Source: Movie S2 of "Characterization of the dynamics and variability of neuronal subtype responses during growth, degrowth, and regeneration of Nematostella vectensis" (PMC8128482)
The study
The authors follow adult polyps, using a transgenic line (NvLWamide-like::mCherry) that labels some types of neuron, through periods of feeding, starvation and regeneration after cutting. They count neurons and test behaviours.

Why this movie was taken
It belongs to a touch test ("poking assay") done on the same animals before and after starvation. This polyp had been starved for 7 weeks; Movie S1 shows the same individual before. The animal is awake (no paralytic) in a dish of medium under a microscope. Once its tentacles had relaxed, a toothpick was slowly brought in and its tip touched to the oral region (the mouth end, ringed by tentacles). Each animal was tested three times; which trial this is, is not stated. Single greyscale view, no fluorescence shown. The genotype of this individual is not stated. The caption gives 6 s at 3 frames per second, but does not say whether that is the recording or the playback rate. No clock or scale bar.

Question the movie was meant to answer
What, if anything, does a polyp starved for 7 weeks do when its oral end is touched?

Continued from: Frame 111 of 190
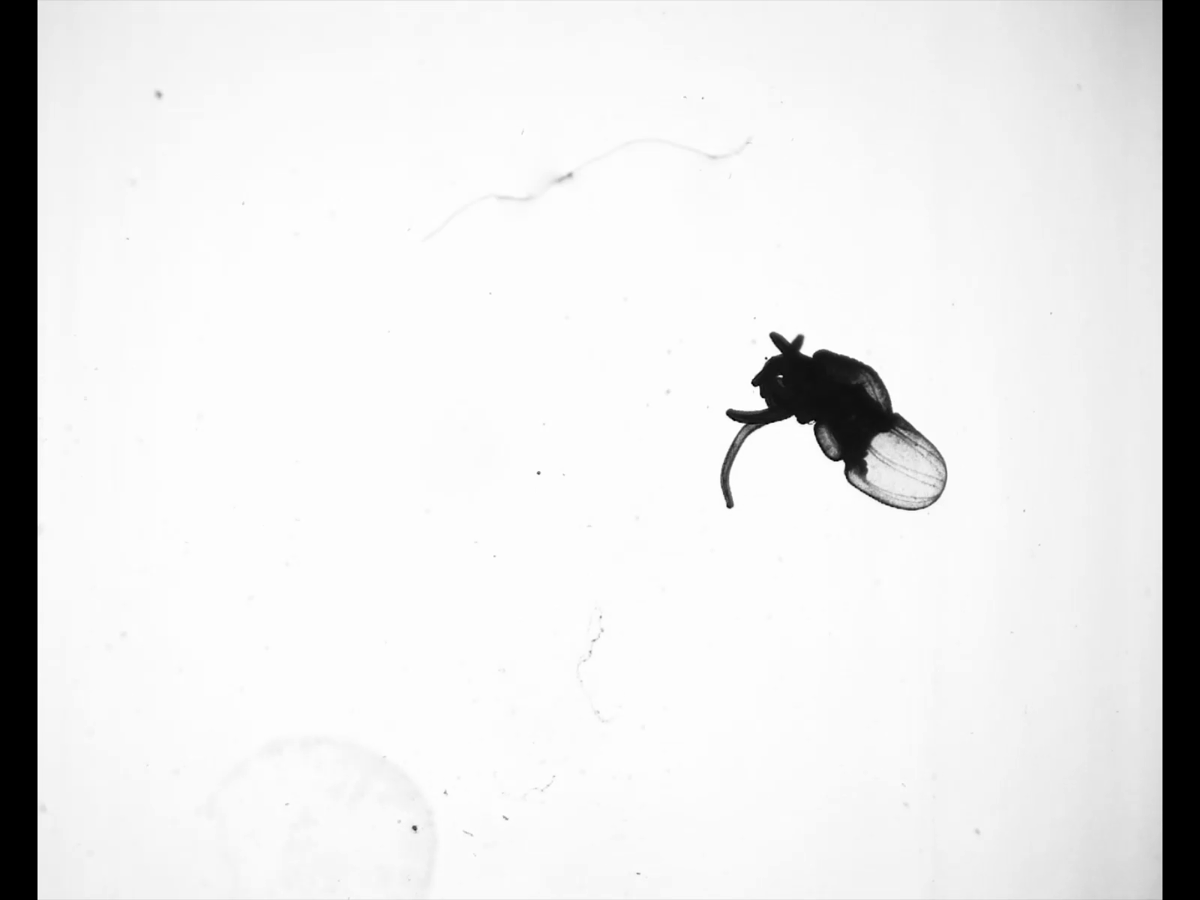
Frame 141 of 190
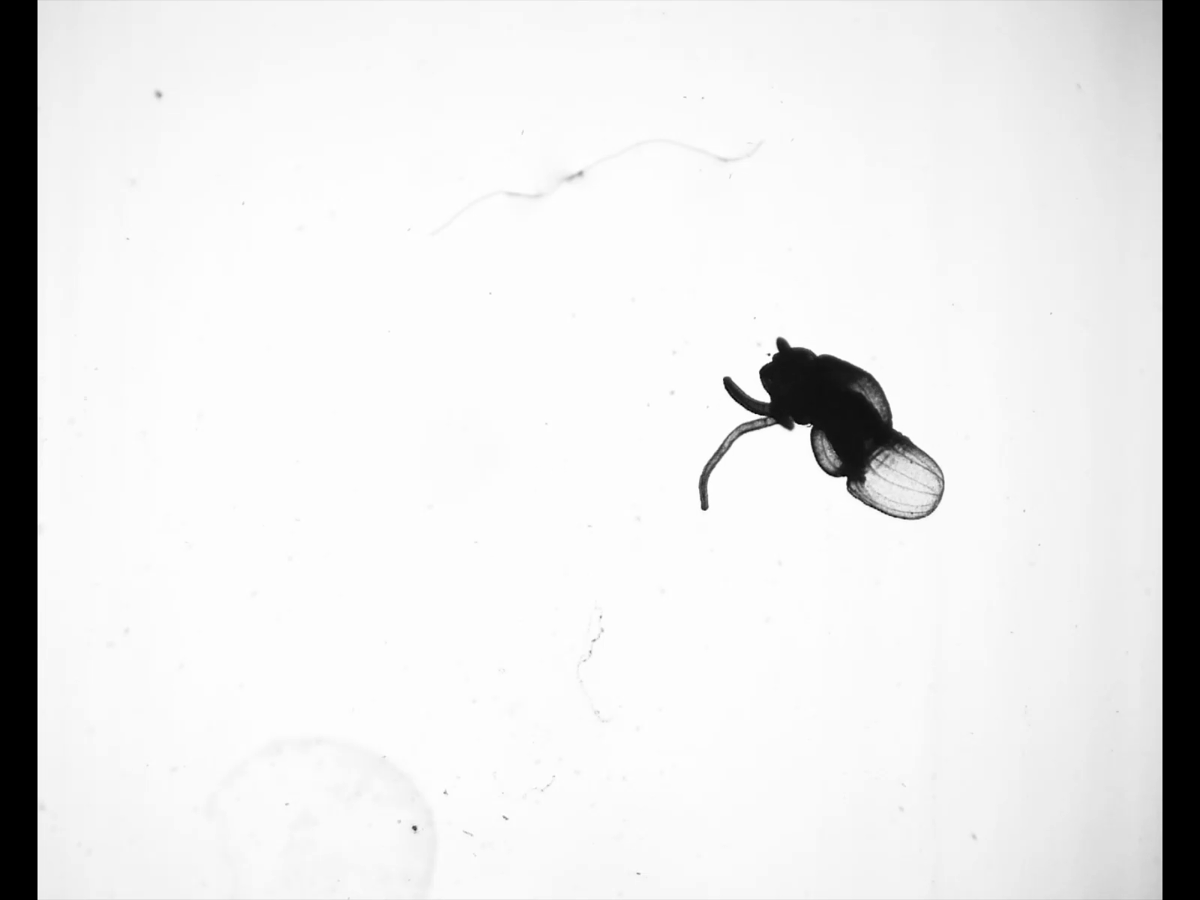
The starved polyp keeps most tentacles withdrawn, while the constriction in its column advances again toward the aboral tip. The narrowing closes about 7% of the distance to the tip, the aboral end becomes slightly slimmer, and the column on the oral side of the narrowing widens as its clear pocket enlarges. Ring muscle is probably travelling as a slow peristaltic wave and pushing gut fluid from the aboral end into the mid-column, though some body roll early in the interval exposes more lengthwise lines and makes part of this change uncertain. Faint crosswise folds near the narrowing fit a wall being gathered there.

Most tentacles are still short, dense stubs and the oral column remains compact, so the withdrawal has long outlasted the touch. The long, slender tentacle and its short neighbour swing steadily apart. More of the long one's base is exposed, but once its base is in view its length does not change, so this is not re-extension. The loose thread in the dish drifts less and less and is nearly still by the end, while the short tentacle swings as fast as ever; bending by its own longitudinal muscle is therefore more likely than drift. The curled tentacles near the mouth close their gap, through roll or further tightening.

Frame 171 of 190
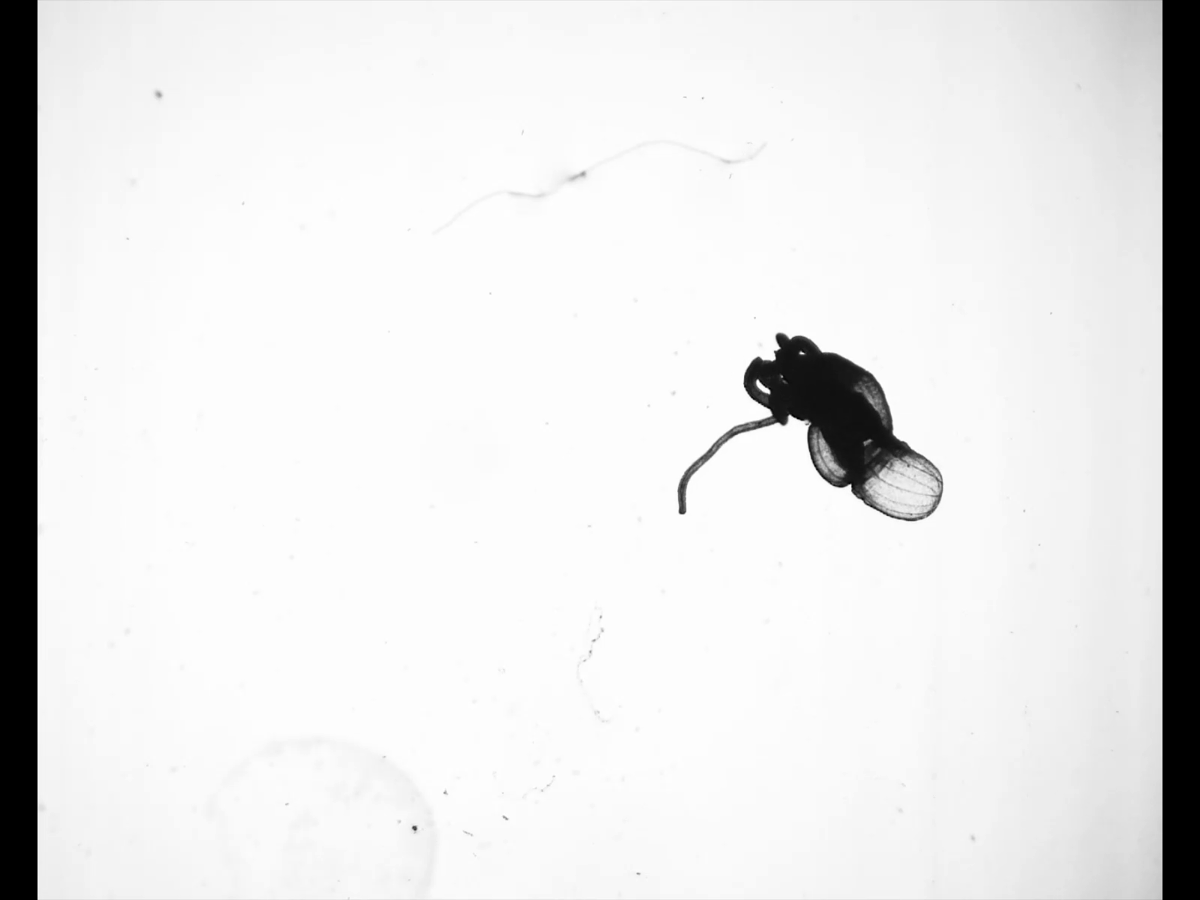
The starved polyp is emptying its aboral end toward the mouth while it moves its tentacles individually. The constriction advances steadily, closing about a tenth of the remaining distance to the aboral tip. The aboral end becomes about a tenth slimmer, and the clear pocket on the oral side of the constriction grows. Marks on the aboral wall and the tip hardly move, so rolling or tilting does not explain this. A peristaltic wave of ring muscle contraction is the likely cause, pressing gut fluid past the narrowing into the mid-column. A clear window opens at the narrowing, probably as wall folds and mesenteries shift.

The long, slender tentacle straightens, thins and gains about 15% in visible length, steadily through the interval, so its longitudinal muscles may be easing. Some of that gain could be a change of tilt. The short, dense tentacle beside it does the opposite, curling steadily until its tip reaches the tissue around the mouth without obvious shortening. Contraction along its mouth-facing side is the likely cause, since the loose thread and the body now barely move. Gaps also open among the curled tentacles, through loosening or rearrangement.

Starvation has abolished neither local tentacle control nor column peristalsis, but most tentacles remain withdrawn and full recovery is not shown.

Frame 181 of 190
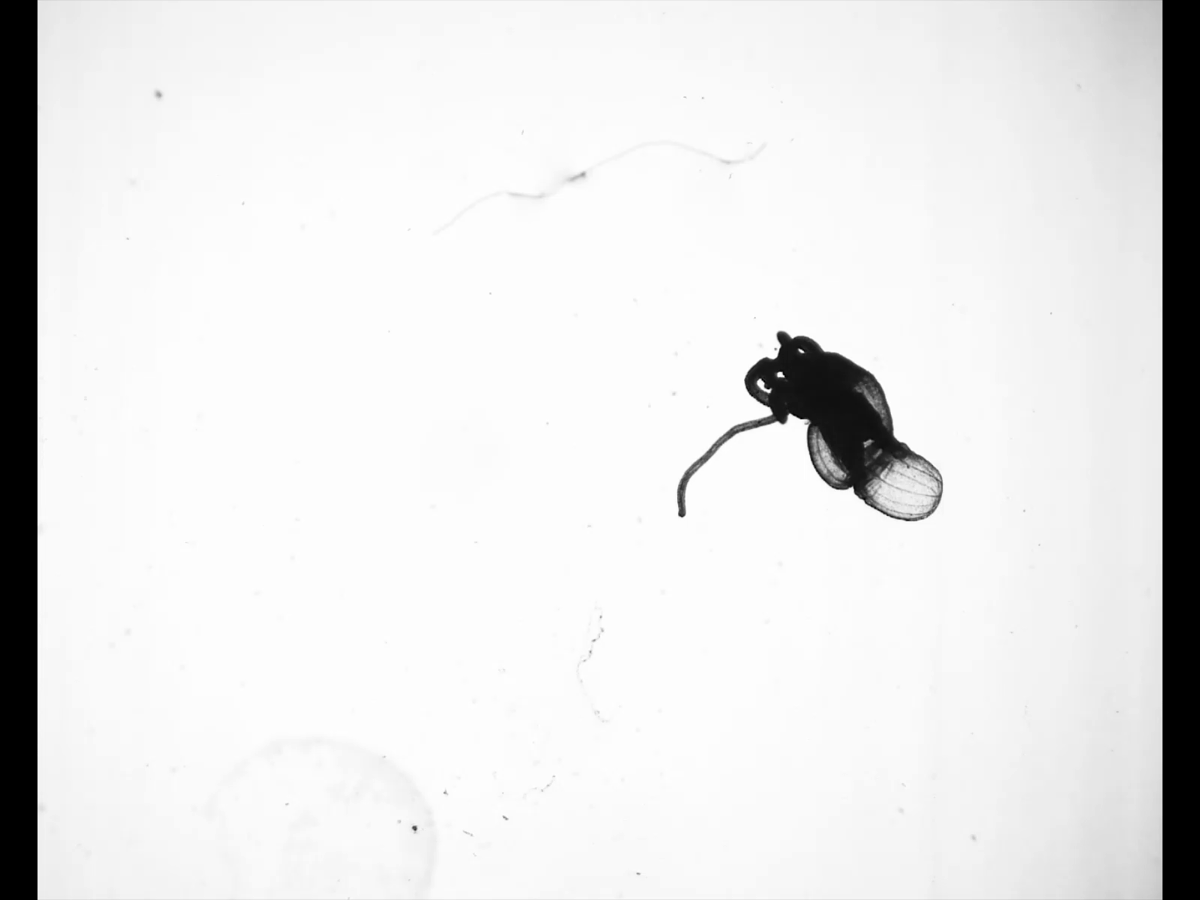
The starved polyp continues its slow column wave and small local tentacle movements, with most tentacles still withdrawn. The constriction takes one more step toward the aboral tip, and the aboral end loses a little more length and width while the pocket beside the column grows slightly, so gut fluid is probably still being pressed toward the mouth. The curled tentacle nearest the mouth tightens slightly at its outer bend, while gaps beside it open or widen. The loose thread hardly moves, so weak, uneven muscle activity in individual tentacles is a more likely cause than drift, though a slight change of tilt could contribute.

The long tentacle straightens a little more and gains about 2% in length. That is less than in the preceding images, but this interval is only one image step, so the lengthening has not clearly stopped. The other tentacles remain short and dense and the oral column compact. Contraction has therefore far outlasted the touch, either because the longitudinal muscles remain active or because fluid returns slowly to the tentacles. In the same animal's fed recording, several tentacles stay longer and re-extend further after the poke, but this poke pushed the starved animal much farther, so one pair of trials cannot assign the difference to starvation.

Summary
*Nematostella* moves by contracting muscle cells against gut fluid, coordinated by a diffuse nerve net. The file holds only 19 distinct images, each repeated for ten frames, so it plays at 3 images per second; the real time between images is not known.

The starved polyp rested with long, fluid-filled tentacles through frame 61 and did not visibly react to the toothpick's approach at frame 71. At frame 81 its outer tentacles were bent but not withdrawn. One image later, at frame 91, with the tip pressed into the oral end, the longest exposed tentacle was about 60% shorter than the longest before and much denser, probably by longitudinal muscle contraction that pushed fluid into the gut.

The tentacles stayed mostly short after the tip withdrew (frames 101–111) and to the last image, frame 181. The longest one left lengthened by roughly a fifth after frame 121, and another curled locally. The polyp's displacement was passive. Meanwhile a constriction crept toward the aboral tip, both before the touch (frames 1–81) and after it (frames 111–181). Late on, the aboral end lost about a fifth of its length and a sixth of its width as clear pockets beside the column grew. This is probably slow peristalsis.

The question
After 7 weeks of starvation, this polyp still responds to oral touch by withdrawing its tentacles and probably compacting its oral column. The movie answers this clearly for the tentacles: they are extended at frame 71, short and dense at frame 91, and mostly still short at frames 101–181 without the toothpick. Sensing, some conduction and contraction therefore still work.

It answers only partly for the column, because pushing, rolling and overlap obscure its length. It does not show that starvation weakened the response. In the same animal's fed recording (Movie S1), touch also shortens the tentacles and column unevenly, and several tentacles stay longer and re-extend further than here. The starved animal was pushed much farther, and each recording is one trial, so this difference may reflect the poke. Latency and recovery time cannot be read without the true image interval.

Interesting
1. A constriction travels toward the aboral tip before and after the poke while marks on the aboral wall stay in place. It suggests that peristalsis continues in a starved animal and resumes or carries on during withdrawal. A similar narrowing advances in the fed recording. I am confident it moves; that it is a ring-muscle wave is probable. Longer filming with a known interval and calcium imaging of ring muscle would test this.

2. Clear pockets grow beside the dark column as the aboral end shrinks (frames 121–181). Fluid is probably being pressed from the aboral end into the mid-column, on top of any squeezed in from the tentacles at the touch. I am moderately sure, since roll adds some uncertainty before frame 141. Dye or beads in the gut, filmed from two sides, would test this.

3. Withdrawal is uneven: one slender tentacle stays longer than its stub-like neighbours (frames 111–181), though it too is probably less than half as long as before if it is the longest resting one. It may simply have started longer, been touched less or been less excited. Touching single tentacles while imaging calcium in neurons and muscle, in fed and starved animals, would separate these.

4. Bent tentacles show no clear withdrawal at frame 81, but do one image later. In other work, young wild-type polyps contract tentacles that are touched (PMC8846589), so this may be a short lag rather than a need for oral contact. My confidence is low. Calibrated probes with fast imaging would distinguish these.

